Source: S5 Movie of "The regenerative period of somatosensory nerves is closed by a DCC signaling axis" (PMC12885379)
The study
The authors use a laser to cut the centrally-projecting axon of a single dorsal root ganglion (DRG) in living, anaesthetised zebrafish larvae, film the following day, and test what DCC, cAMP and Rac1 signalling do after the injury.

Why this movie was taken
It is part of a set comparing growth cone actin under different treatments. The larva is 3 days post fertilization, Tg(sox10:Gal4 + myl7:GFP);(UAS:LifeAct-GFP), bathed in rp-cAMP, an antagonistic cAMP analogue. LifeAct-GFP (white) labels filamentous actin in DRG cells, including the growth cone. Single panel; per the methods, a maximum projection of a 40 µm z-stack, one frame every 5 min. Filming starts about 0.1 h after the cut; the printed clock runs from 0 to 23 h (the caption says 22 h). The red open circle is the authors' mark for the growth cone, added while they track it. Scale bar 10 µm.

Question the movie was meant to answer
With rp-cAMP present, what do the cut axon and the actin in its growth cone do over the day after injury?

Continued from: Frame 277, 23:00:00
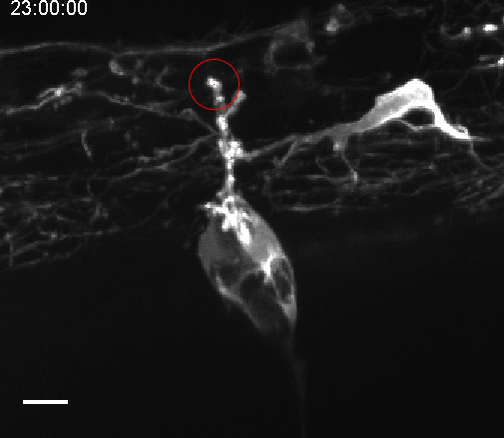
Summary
A DRG neuron's central axon normally carries touch signals into the cord. After the cut, a tapered, F-actin-rich stalk about 14 µm long remained. By 01:15 it had gathered actin into a growth cone, which probed sideways, forked and gained a few micrometres by 05:15, then collapsed by 07:05, although a faint leading process survived. From 07:20 to 08:30 the main burst followed that process for about 11 µm, probably with adhesions and microtubules securing the new shaft.

The tip added small gains until about 15:20, then mostly remodelled in place, losing its actin cap by 16:55, rebuilding it by 19:35 and ending as a small knob on a beaded shaft. The stalk spans about 34 µm at 13:00 and 27 µm at 23:00, but the tip does not back away from the dorsal tract: their gap was about 27 µm at the start, 9 µm at 13:00 and 7 µm at 23:00. The ganglion and ventral fibres move dorsally over these hours, so tissue movement or tilt probably explains the shortening.

The dorsal tract itself broke into beads above the ganglion within the first hour, kept a gap of about 25 µm, and was bridged by sox10-lineage processes at about 13:15. Other sox10-lineage cells extended, contracted and probably contacted the shaft.

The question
This movie answers the question partly. With rp-cAMP present, the cut axon regrows and keeps most of its new shaft (00:00, 07:05, 08:30, 13:00, 23:00). Its growth cone repeatedly assembles and dismantles F-actin: lateral arms at 05:50, a collapsed stump at 07:05, a head that is broadest at 10:40-11:40, a compact cap at 16:35, a faint tip at 18:25, a rebuilt head at 19:35 and a small knob at 23:00. The nearest thing to an invasive focus is the compact, dorsally pointing column of about 03:30 to 04:45, which preceded a modest advance; I saw no focus that clearly led entry, and the tip stays short of the dorsal tract. However, the projection hides depth, so entry is not excluded. In the paper's vehicle-treated axon (S3 Movie), the tip peaks near 11:00 and falls back about 15 µm, to the ganglion, by 23:00, and untreated axons are known to withdraw a second time (PMC6996490). The shaft kept here therefore differs from that control in the direction expected if rp-cAMP helps the axon persist, but one axon of each cannot establish it.

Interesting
1. Actin abundance and advance look uncoupled. A thin process led the 07:20-08:30 burst, whereas broad heads at 05:50, 10:40 and 19:35 accompanied little gain. Adhesion or microtubule entry may limit growth. Moderately sure, from one axon. Test by imaging EB3 comets and a paxillin reporter alongside LifeAct across many axons.

2. The dorsal tract regrew across its gap from one side, covering about 20 µm between 08:30 and 12:40, and sent strands to the stalled growth cone. Confident in the gap and its closure, unsure whether the processes are neighbouring sensory axons or oligodendrocyte-lineage cells. Test with separate DRG-neuron and olig2 labels and unprojected stacks, asking whether the cut axon uses the bridge.

3. A sox10-lineage cell moved its soma roughly 25 µm toward the axon between 19:00 and 21:00 in two steps, partly slipped back, and still had its main process meeting the shaft at 23:00. It may be an oligodendrocyte precursor; such cells contact the entry zone in uninjured larvae too (PMC9207214), so a response to injury is only a guess. Test with cell-type-specific labels, uninjured controls and ablation.

4. F-actin rings and clumps repeatedly formed and dispersed in the ganglion, some within minutes. They could be satellite-glial probing, attempted engulfment or neuronal cortical pulses. Confident that they recur, unsure of cause. Test with separate glial and neuronal membrane labels, a cell-death reporter and uninjured ganglia.

